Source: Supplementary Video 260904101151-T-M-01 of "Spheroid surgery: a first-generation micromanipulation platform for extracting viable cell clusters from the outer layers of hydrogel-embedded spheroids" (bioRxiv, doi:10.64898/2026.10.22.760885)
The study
The authors embed living spheroids (1 to 4 days old) in a synthetic dextran hydrogel under culture medium. Using a hand-steered, pressure-controlled glass micropipette filled with trypsin, they try to detach small groups of cells from the outer layers and release them elsewhere in the gel.

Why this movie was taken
It records one manipulation attempt on a spheroid of T-47D human breast cancer cells. It is a single-panel, greyscale, transmitted-light view (Dodt gradient contrast, 40x water-immersion objective), with no fluorescent marker or dye. The tapered object entering from the right in the first frame is the micropipette; tips in the study were about 3.5 to 14 µm in outer diameter. The frames carry no clock or scale bar, the real frame interval is not stated, and many frames are duplicates.

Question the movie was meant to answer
How do the targeted cells and the spheroid respond to the micropipette, and where does any material end up?

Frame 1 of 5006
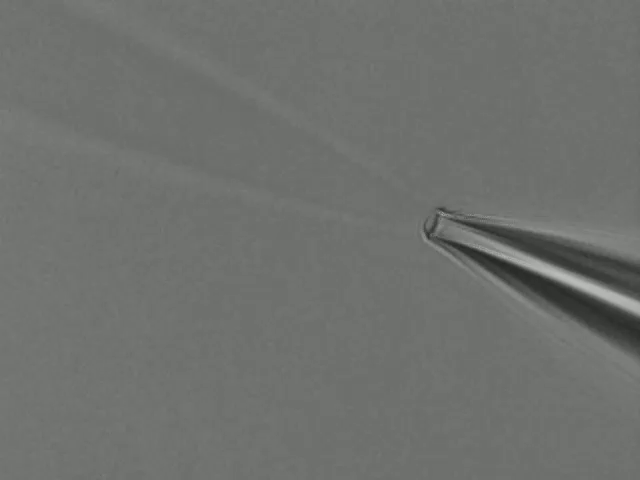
The system is a T-47D spheroid, a ball of luminal breast cancer cells embedded in dextran hydrogel, although no cell is in view yet. From other work, T-47D cells are epithelial and hold together mainly through E-cadherin junctions, backed by desmosomes and coupled to cortical actin, so a tug on one cell is shared with its neighbours. Trypsin cleaves exposed adhesion proteins and any matrix between cells. Calcium bound to E-cadherin partly shields it from trypsin, so loosening should depend on dose, time and how far the enzyme penetrates. The experiment asks whether local digestion plus suction can free a small outer group while the rest of the spheroid stays cohesive, and whether that group survives transfer as a unit.

At this moment the cells have not been challenged. The open pipette tip sits in clear, featureless surroundings, either medium or gel, with no cell or debris at its mouth and nothing recognisable in its lumen. Two faint bands fan out ahead of the tip; they are possibly the edges of a trypsin stream leaving under positive pressure, made visible by a refractive index difference, but an optical effect of the glass could look similar. The frame therefore serves as the baseline before contact.

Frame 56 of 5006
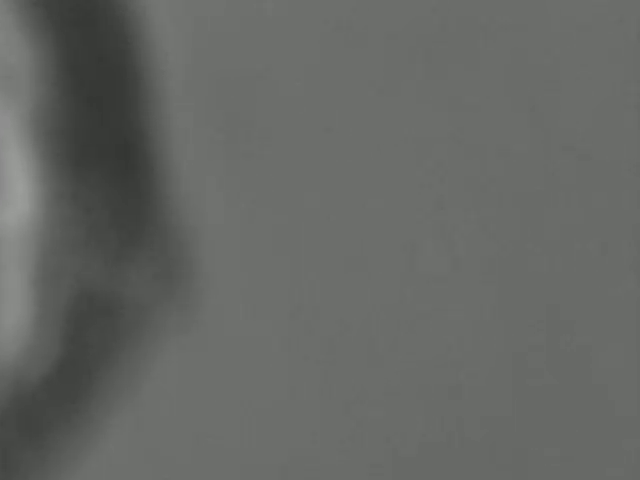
The spheroid has probably come into view for the first time, still out of focus and with no pipette touching it. Its large, rounded margin enters as the operator moves focus and stage away from the tip, so this is a search for the target and not cell movement. A broad dark rim around a brighter interior fits a thick, compact mass that bends light strongly at its edge. In other epithelial spheroids, such compaction comes from E-cadherin adhesion and actomyosin tension, which pull the surface cells together. The outline is not perfectly smooth: it bulges to a blunt corner, possibly a few outer cells standing proud, which would be an accessible target. No cell borders resolve, so neither cell identity nor health can be judged, and another aggregate or a gel feature is not excluded.

The faint bands ahead of the tip disappeared as the tip blurred, which leaves trypsin outflow unconfirmed.

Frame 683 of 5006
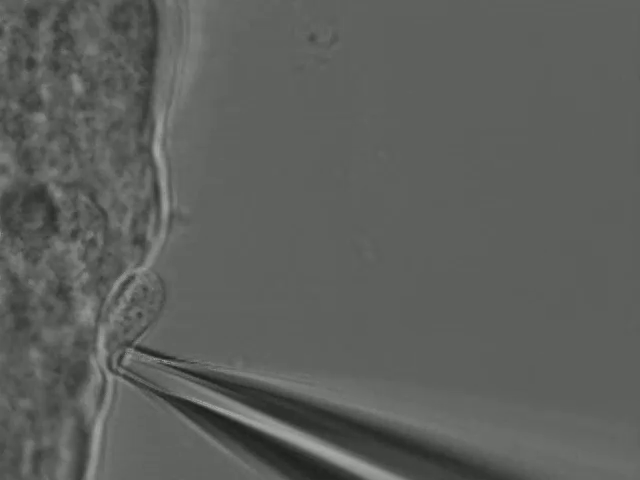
The pipette is working an outer cell loose at its base, and the cell bends but still holds on. The spheroid is now in focus: a dense, granular mass with a continuous margin and one ovoid body standing proud of it, a single large cell or perhaps a tight pair. This supports the earlier reading of the blunt corner as an accessible target. The tip first met the body's outer face, then slid to its lower end and pressed into the angle where it joins the spheroid. The body tilted and drew out into a teardrop narrowing toward the tip, while the spheroid surface dented beneath it.

A distinct boundary now runs behind the body, suggesting the contact is narrowing to its upper part, although refocusing also sharpens that edge. Mechanical prying, mild suction and trypsin cutting of exposed cadherins could each contribute; neither flow nor enzyme is visible. The body's outline stays smooth, without blebs, so its membrane is probably intact. Neighbouring cells remain in place, so the loosening is local so far.

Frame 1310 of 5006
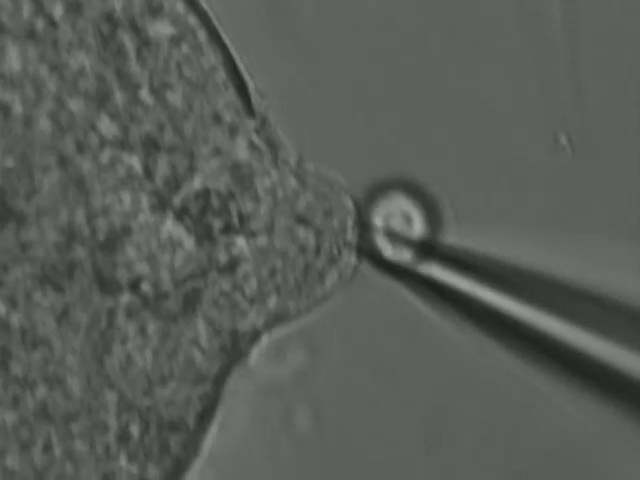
The spheroid is now yielding as a connected tissue: its outer layers are drawn into a broad, blunt cone toward the pipette, with no gap opening at the base. Before this, the ovoid outer body probably came free. It stayed against the margin through repeated pushes at its base and became rounder. The tip then dug into the tissue beside it, and soon a rounded, refractile body of similar size lay next to the shaft, about three body widths clear of the margin. I cannot follow the crossing itself, so a different loosened cell is possible. Rounding fits a cell whose cortical tension is no longer opposed by adhesions, although focus produces much of the brightness.

The pipette next worked at a smoother, gently convex stretch of margin, which became the cone. Suction or adhesion to the withdrawing tip probably pulls it, with junctions and actomyosin spreading the load over many cells. Trypsin may have softened the surface, but its action cannot be seen. The loosened body now overlaps the tip and nearly touches the cone, and its viability is untested.

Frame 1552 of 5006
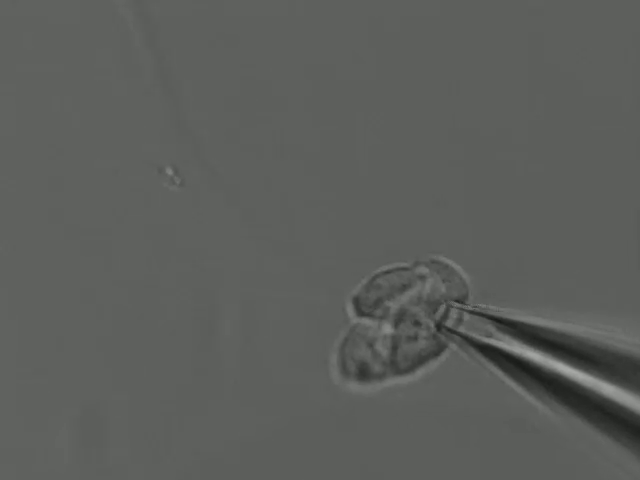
A small group of cells has now torn free of the spheroid and stays together at the pipette mouth. The cone first stretched into a blunt finger, then parted behind its leading cells, leaving a pointed spike on the spheroid. The junctions there probably failed before those within the group, from suction-held pulling on contacts that trypsin may have weakened. The spike shortened before leaving view, which fits elastic recoil of stretched cells and their actomyosin.

The captured group, at least two cells and perhaps three or four, at first trailed tapered lobes, which then became shorter and rounder. Cortical tension probably rounds cells that have lost their neighbours, while surviving internal adhesions keep them joined. Smooth outlines argue against gross rupture but do not prove viability. Most of the group remains outside the pipette, with at most a small part drawn into the lumen.

The refractile body stayed at the spheroid margin, so it was not the captured material, and its identity as a rounded cell remains uncertain.

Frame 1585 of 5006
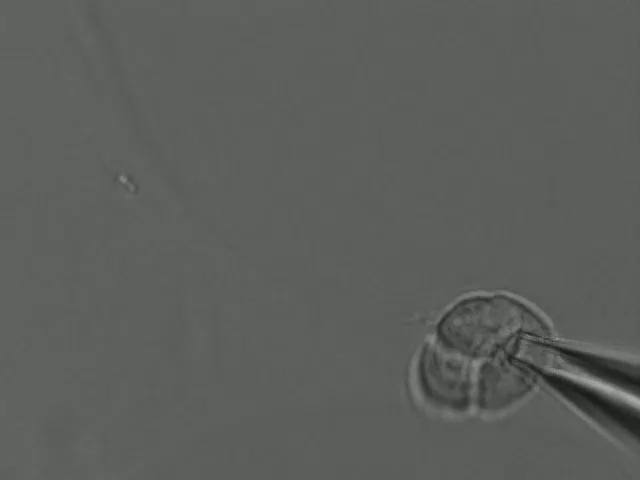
The captured group is rounding up into one compact cluster, so its cells still adhere to each other after being torn from the spheroid. As the pipette carries them farther from the gel particle behind them, the notches between their lobes become shallower and the outer faces merge into a smoother, domed outline. Most of this happens early, then the shape nearly holds. Cortical tension on the free surfaces, working against surviving cadherin contacts, probably drives such compaction, with elastic recovery from the earlier stretch helping. Rotation or a focus shift could contribute, and may partly explain why the borders now look sharper.

Those borders support at least three cells and probably four: two lower cells meet along a straight interface beneath a larger upper profile, whose shallow notch suggests a second cell. Trypsin has therefore not separated the group, though molecular junction integrity is unknown. The cells remain outside the mouth without obvious further uptake, held by suction or adhesion, and show no clear blebbing.

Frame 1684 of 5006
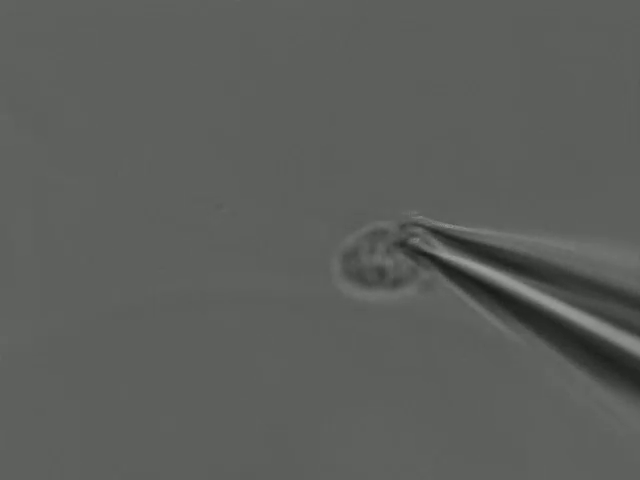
The captured group abruptly loses most of its exposed cells, possibly into the pipette. For most of the interval its cells kept their borders and arrangement while being carried, so surviving adhesions withstood transport. Then the upper cell became smaller and rounder and narrowed toward the mouth as the others shifted around it. The next view, blurred, still shows a large group with a pale, thin outline beside its far side. Soon afterwards only a small, granular, slightly defocused body remained outside, a little over a third of the group's former projected area and about the size of one cell.

Suction stronger than cortical tension could draw a cell through an opening narrower than itself, and intact junctions could pull its neighbours along. However, no cell can be followed up the lumen. The pale outline could be a bleb or the ghost of a ruptured cell, though blur or a gel feature could look similar. Rupture, loss from the tip or rotation out of focus therefore remain possible, although focus alone is unlikely to explain so much shrinkage. The remaining outline is smooth, but squeezing could still injure membranes or nuclei, and viability is untested.

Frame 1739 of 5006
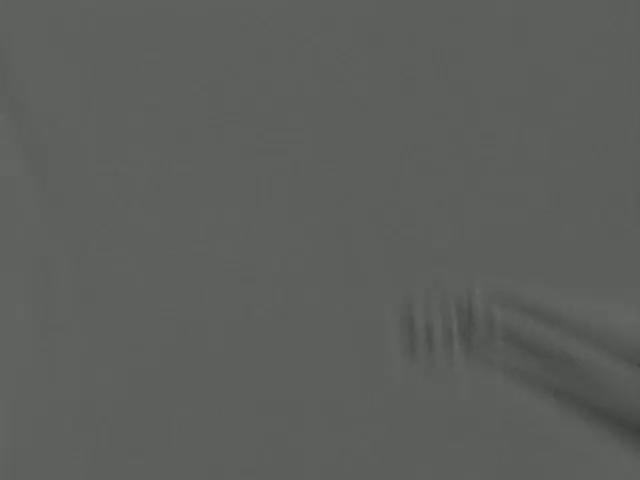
The remaining captured cells stay attached to the pipette mouth while the operator moves back to the spheroid and then away. Their exposed part is about the same size before and after the trip. This suggests that the loss of cells has paused, with suction or adhesion to the glass now holding the remainder. The present stripes across them are probably a motion or video artefact and not fragmentation, so they say nothing about membrane health.

The spheroid, briefly in focus, has kept a continuous, cohesive margin with rounded cell outlines behind it. Only small pointed projections stand where cells may have been pulled away. If this is the tear site, the long spike has recoiled almost completely, and damage stayed local.

A rounded, refractile body lies separate from that margin. It is probably the earlier loosened body, left behind as the cone recoiled, because it stands within a body width of where it last stood relative to a gel particle. Its brightness alone does not show whether it is alive.

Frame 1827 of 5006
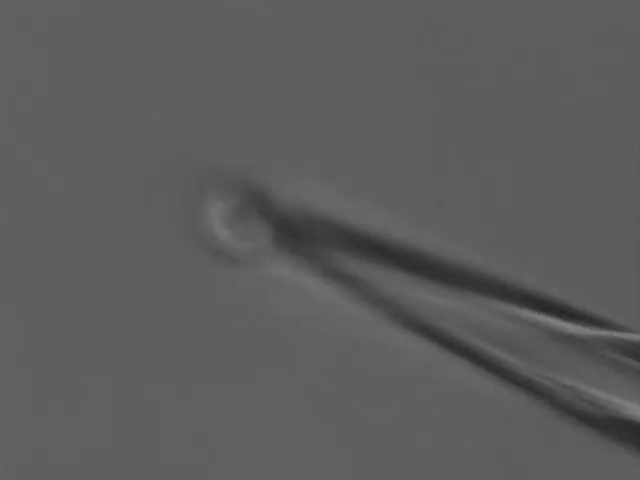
At least one captured cell is probably still held at the pipette mouth, and no release is seen. The tip returns bearing a smooth, rounded body, blurred by defocus and no larger than the portion exposed before. Its intact outline supports reading the earlier stripes as an artefact and not fragmentation. Suction or adhesion to the glass probably retains it, while cortical tension keeps its free surface round. The tip was out of view for most of the interval, however, so I cannot prove it is the same material or exclude a brief loss and recapture. No cell is recognisable in the lumen, so uptake of the missing group members remains unproven.

Meanwhile, the operator surveyed the surroundings. A rounded, refractile body passed by, possibly the earlier loosened cell, followed by a dense mass and smaller, separate bodies at other depths. These could be loose cells, small aggregates or debris, and none can be traced to the captured group. Their changing contrast reflects focus and says nothing about viability.

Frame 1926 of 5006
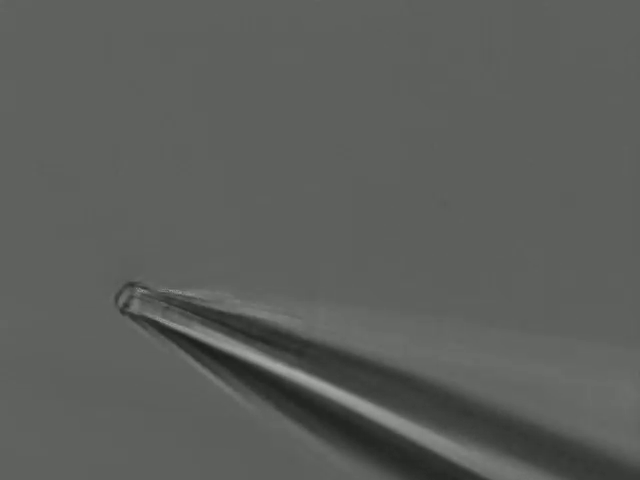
The pipette has lost most or all of its exposed cell material, but no intact cell group is seen being delivered. When refocused, the body at the mouth was coarsely granular and rough-edged, so the smooth outline I described before probably came from defocus. That texture fits a stressed or dying cell, or cell debris, although focus strongly affects granularity. The body then gave way to a smaller, dark, rounded remnant, while thin, irregular material appeared along the outside of the shaft. This is possibly torn membrane, cortex or sticky released DNA left after suction and squeezing ruptured cells, but partial uptake or ejection could also shrink the exposed body.

The remnant and the shaft material are then gone. The tip now carries only a small rounded cap, which may be the glass rim, a droplet or residue. The shaft also looks different, so cleaning or exchange of the pipette is possible. The material's final location and viability remain unknown.

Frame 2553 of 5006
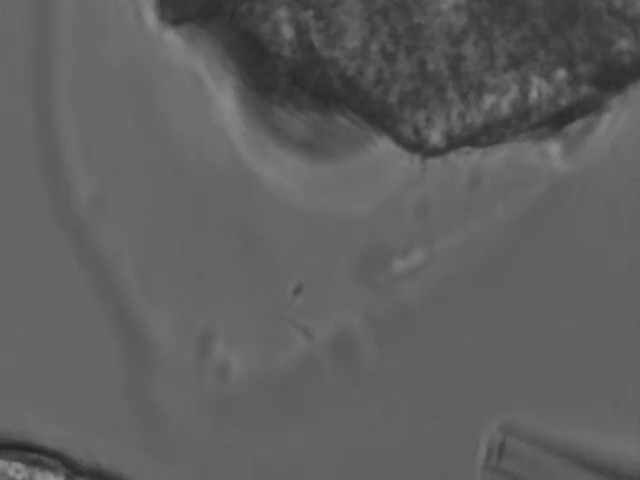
The spheroid gives up one elongated cell, which is then lost. The emptied tip pressed into the margin beside two rounded cell profiles. As it withdrew, a body was drawn out like a finger, still rooted in the margin, and then parted at its base. It lay free of both spheroid and tip as a smooth, granular ovoid about one and a half times as long as wide, with a tapered rear end and no internal border, so it is probably one cell. Retraction of its last attachment, with cortical tension, probably shortened the taper. The margin closed to a continuous line, so the tear was local. Trypsin may have weakened the contacts, but pulling alone could suffice.

The tip then touched the cell and tilted it, and soon the mouth was empty as the view moved. A dark, defocused spot off the margin could be the lost cell. A smooth ovoid body then seen on the margin could be the same cell re-adhering, but it may be another outer cell.

A further probe pressed beside that ovoid and drew up only a short peak, which slipped free, so junctions there held. The view now shows a dark-edged mass with a pointed corner.

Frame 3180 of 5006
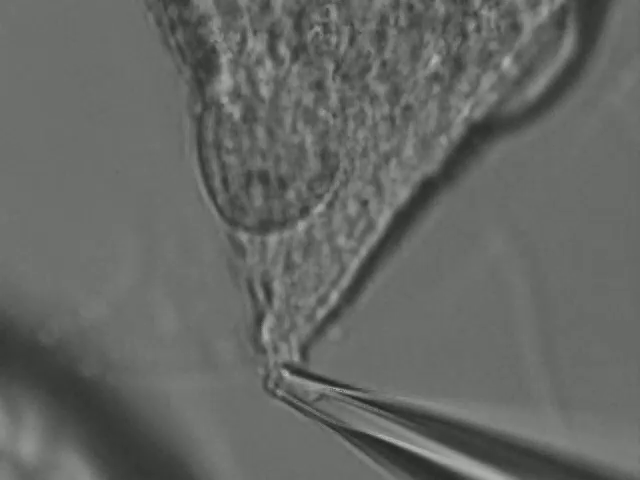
The spheroid is again yielding as a connected tissue, this time drawn into a much longer cone that tapers to a thin neck at the pipette mouth. The tip first touched the pointed corner, then worked at the nearby margin. As it withdrew, it pulled out a short point that kept lengthening, more slowly toward the end, without parting. The straight, continuous flank suggests that junctions and actomyosin share the load over many cells, while the narrow neck probably concentrates stress and is a likely place to fail. Suction or adhesion to the glass provides the grip; trypsin may have softened contacts, but its action cannot be seen.

A large, granular dome on one flank keeps its rounded outline while the tissue beside it is drawn past. It is perhaps a separate lobe with its own cohesion, or lies at a slightly different depth. Some material reaches the mouth, but no cell is clearly inside.

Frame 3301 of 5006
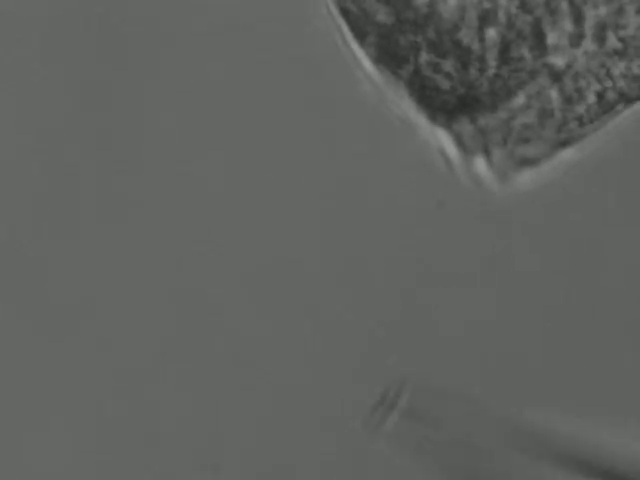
The spheroid has lost a small piece, and its stretched tissue has recoiled. The neck failed in stages: one flank parted first, leaving a ragged stub, while a thin strand still tethered a teardrop-shaped body at the mouth. That strand then broke. It could be stretched membrane and cortex held by a last few junctions, possibly weakened by trypsin.

The cone snapped back quickly, then crept further, while the neighbouring mass stayed put, so this is tissue retraction and not stage movement. The granular dome moved back too, and its movement over equal steps fell to about a sixth once the strand had gone. This shows that it is mechanically coupled to the spheroid despite its separate outline. Fast then slow retraction suggests elastic release followed by viscous cell rearrangement. Two small points marked the tear.

The freed body shortened into a compact shape beside the mouth, as cortical tension would produce. Its projected area is less than half that of the elongated cell pulled out earlier, so it is at most one small cell and may be a torn fragment. Soon afterwards the tip, in focus away from the spheroid, carries only a small rounded cap. The piece has therefore left the mouth or gone inside, unseen. The spheroid margin seen now is blunt and carries two small points, probably the same site.

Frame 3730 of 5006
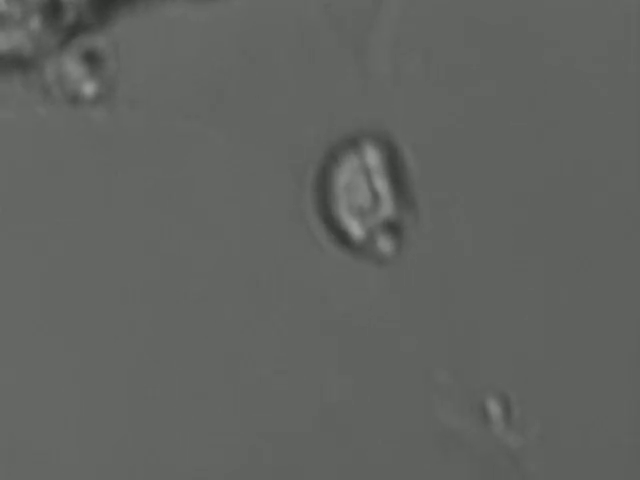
The spheroid has yielded a second piece from this region, and the piece has probably already been let go. The tip pressed into the margin beside the pointed corner, then drew the outer tissue into a broad cone, again without a gap at its base. The cone then tore near its apex, leaving a cleft between two short points, as expected if junctions fail locally while the bulk stays cohesive. Trypsin may have helped, but its action cannot be seen.

The freed piece at first looked like a large, clear, thin-walled bulge beyond a granular part at the mouth. In better focus it is mostly one finely granular ovoid body with a small clear cap at its far end, probably a single cell. The cap could be a bleb, where membrane has separated from its actin cortex, but much of the earlier clear bulge was a focus effect.

The cell kept this shape during transport, then the mouth was abruptly empty, with no cell recognisable in the lumen. A refractile ovoid body of similar size now lies free near the spheroid, with an internal line and a small round attachment. It is probably the released piece, although the moment of release and the intention are not shown.

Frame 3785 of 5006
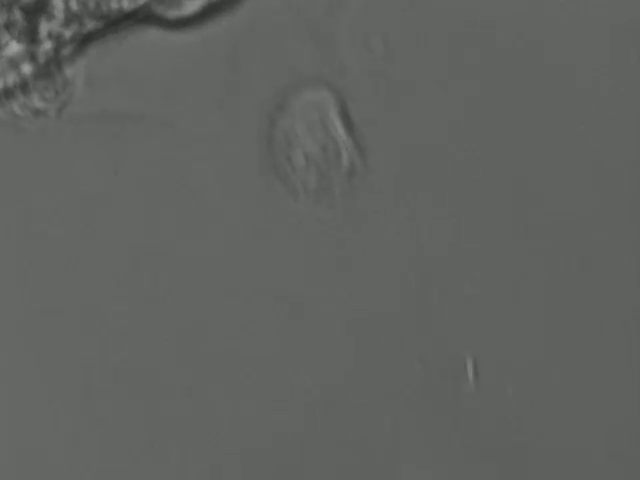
The loose ovoid body is probably a damaged or stressed single cell, now drifting free and not anchored to the spheroid. In focus it has one continuous outline, a coarsely granular region and a smooth, clear cap at one end, so the internal line was probably a defocus effect. The same layout and a similar size were seen in the piece carried on the pipette, so this is probably that piece after release, although the transfer itself was not in view. The cap could be a fluid-filled bleb from which organelles are excluded. An eccentric nucleus or a patch of clear cytoplasm could look similar.

The body drifts from the start, moving toward the spheroid by about a quarter of its length, then shifts faster at the end together with a small distant particle. Medium flow, perhaps from pipette or stage movement, would carry both; active migration would not. The streaks now across it fit motion blur and are not evidence of rupture. The spheroid stays cohesive, with a rounded, granular cell or bleb still attached to its margin.

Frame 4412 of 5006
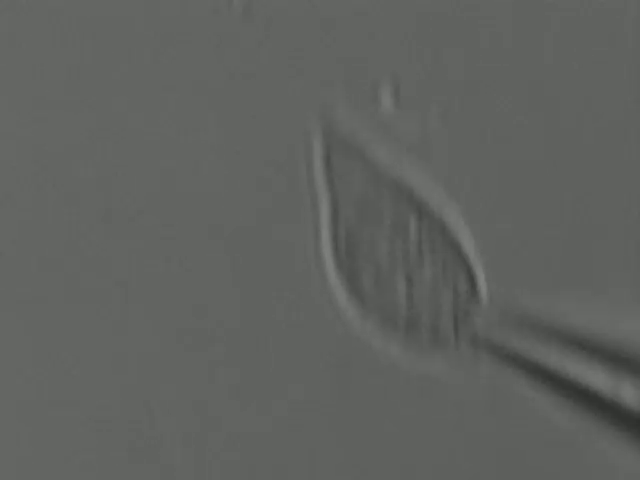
The spheroid has now given up its largest body so far. It is probably a single swollen or giant cell, although a tight group with unresolved borders is possible: its projected area is roughly twice that of the elongated cell freed earlier and at least that of the first captured group. Before this, the loose cell came to lie against the margin again, which does not by itself show re-adhesion. The pipette first pressed into the cleft between this dome and a granular lobe, with little visible loosening. The tip then gripped the dome, and withdrawal drew the spheroid into a cone whose strands converged on the body's base, as expected if a few remaining junctions and actin-rich attachments carry the load. Trypsin may have weakened them, but this cannot be seen. A small scrap of material came off behind it at the tear.

In sharp views the body has a smooth rim, scattered granules and no internal border. Once carried away, it changed from round to leaf-shaped, with a point opposite the mouth. A faint thread runs from that point back toward the tear, so a stretched tether probably pulls out this soft surface. The present streaks fit motion blur. The continuous outline argues against gross rupture but does not show viability, and the body remains outside the pipette with no release.

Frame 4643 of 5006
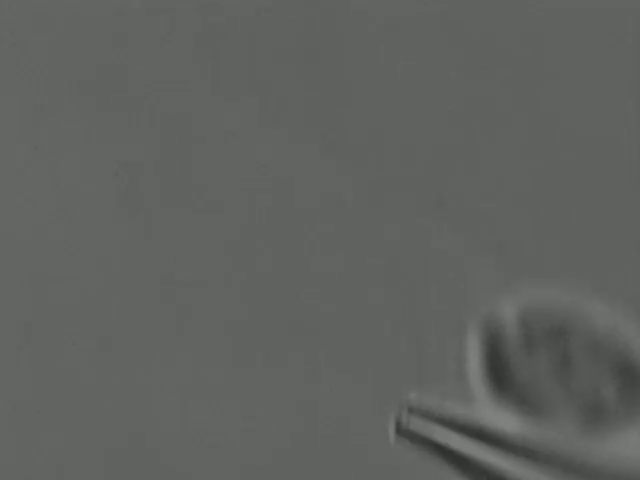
The captured cell is probably damaged but not wholly ruptured, and it is now off the pipette mouth. In focus it is a coarsely granular body trailing a clear, thin-walled cone. The granular part probably holds the organelles, and the cone may be membrane that has lost its cortex. The cone's point keeps its place relative to nearby particles while the body is pulled about, so it is probably attached to gel or residual material, and this tether, not drag, explains the pointed shape.

As the tip slides to the body's lower edge, the granular part rounds up. On its far side a clear lobe with a small vesicle gives way to a larger, rounded bulge, as in blebbing where pressure lifts weakened membrane, although focus affects its apparent size.

The cell then leaves the mouth abruptly, and the cone is no longer seen around it, as if the tether had let go, though defocus could also hide so thin a wall. The tip now looks empty, with a defocused oval body, probably the same cell, beside the shaft. Sticking to the glass is possible, and neither deliberate delivery nor survival is shown.

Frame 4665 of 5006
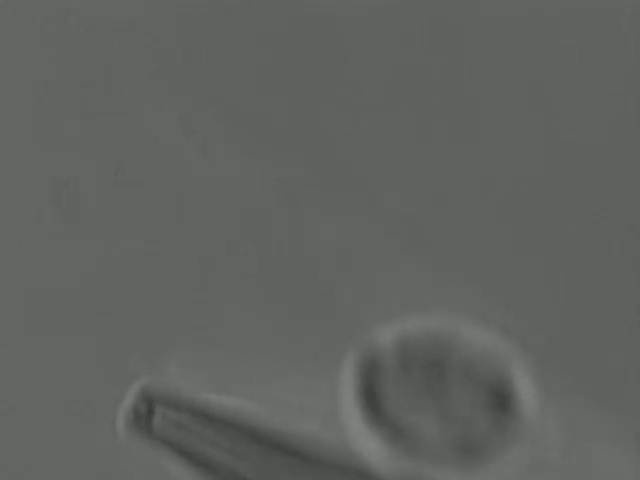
The captured cell is no longer held at the pipette mouth, and it does not seem firmly stuck to the glass either. The tip first draws back almost level with the cell's near edge, then extends well past it, so the two move independently by about a cell width. If the membrane were firmly anchored to the shaft, the cell should have travelled with the tip or been drawn out. It keeps a rounded shape instead, which weakens my concern about sticking, although weak contact that lets it slide or roll along the glass is still possible.

The whole cell is now visible as a nearly round body with a continuous outline, without the earlier clear cone. Residual cortical tension or internal pressure probably rounds it once pulling stops. The boundary of the side bulge is fainter, but defocus could hide it, so bleb retraction is not shown. Lasting placement in the gel and survival also remain unproven.

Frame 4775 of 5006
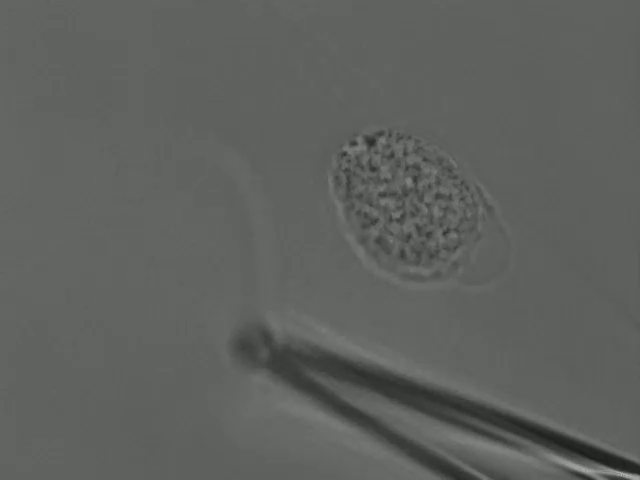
The captured cell now lies free of the pipette, and its injury persists. It first kept its position relative to the shaft, then the tip drew sideways and back, opening a clear gap. The cell was neither dragged nor drawn into a tether, and its bulge kept facing the same way, so firm adhesion to the glass is unlikely. This supports separation, but not lasting anchorage in the gel.

In focus, the cell is ovoid, with coarse granules beside a clear, thin-walled bulge; the rounder shape and fading bulge I described earlier were therefore largely defocus. The bulge is probably a bleb whose membrane has lifted off the cortex, keeping organelles out. Its persistence suggests that cortical repair, which retracts blebs in healthy cells, is weak or absent here. The continuous outline argues against gross rupture, but survival is untested.

A faint curved band leads from the mouth, passing the cell without touching it. It could be outflow, a sticky strand of cell residue or a track in the gel.

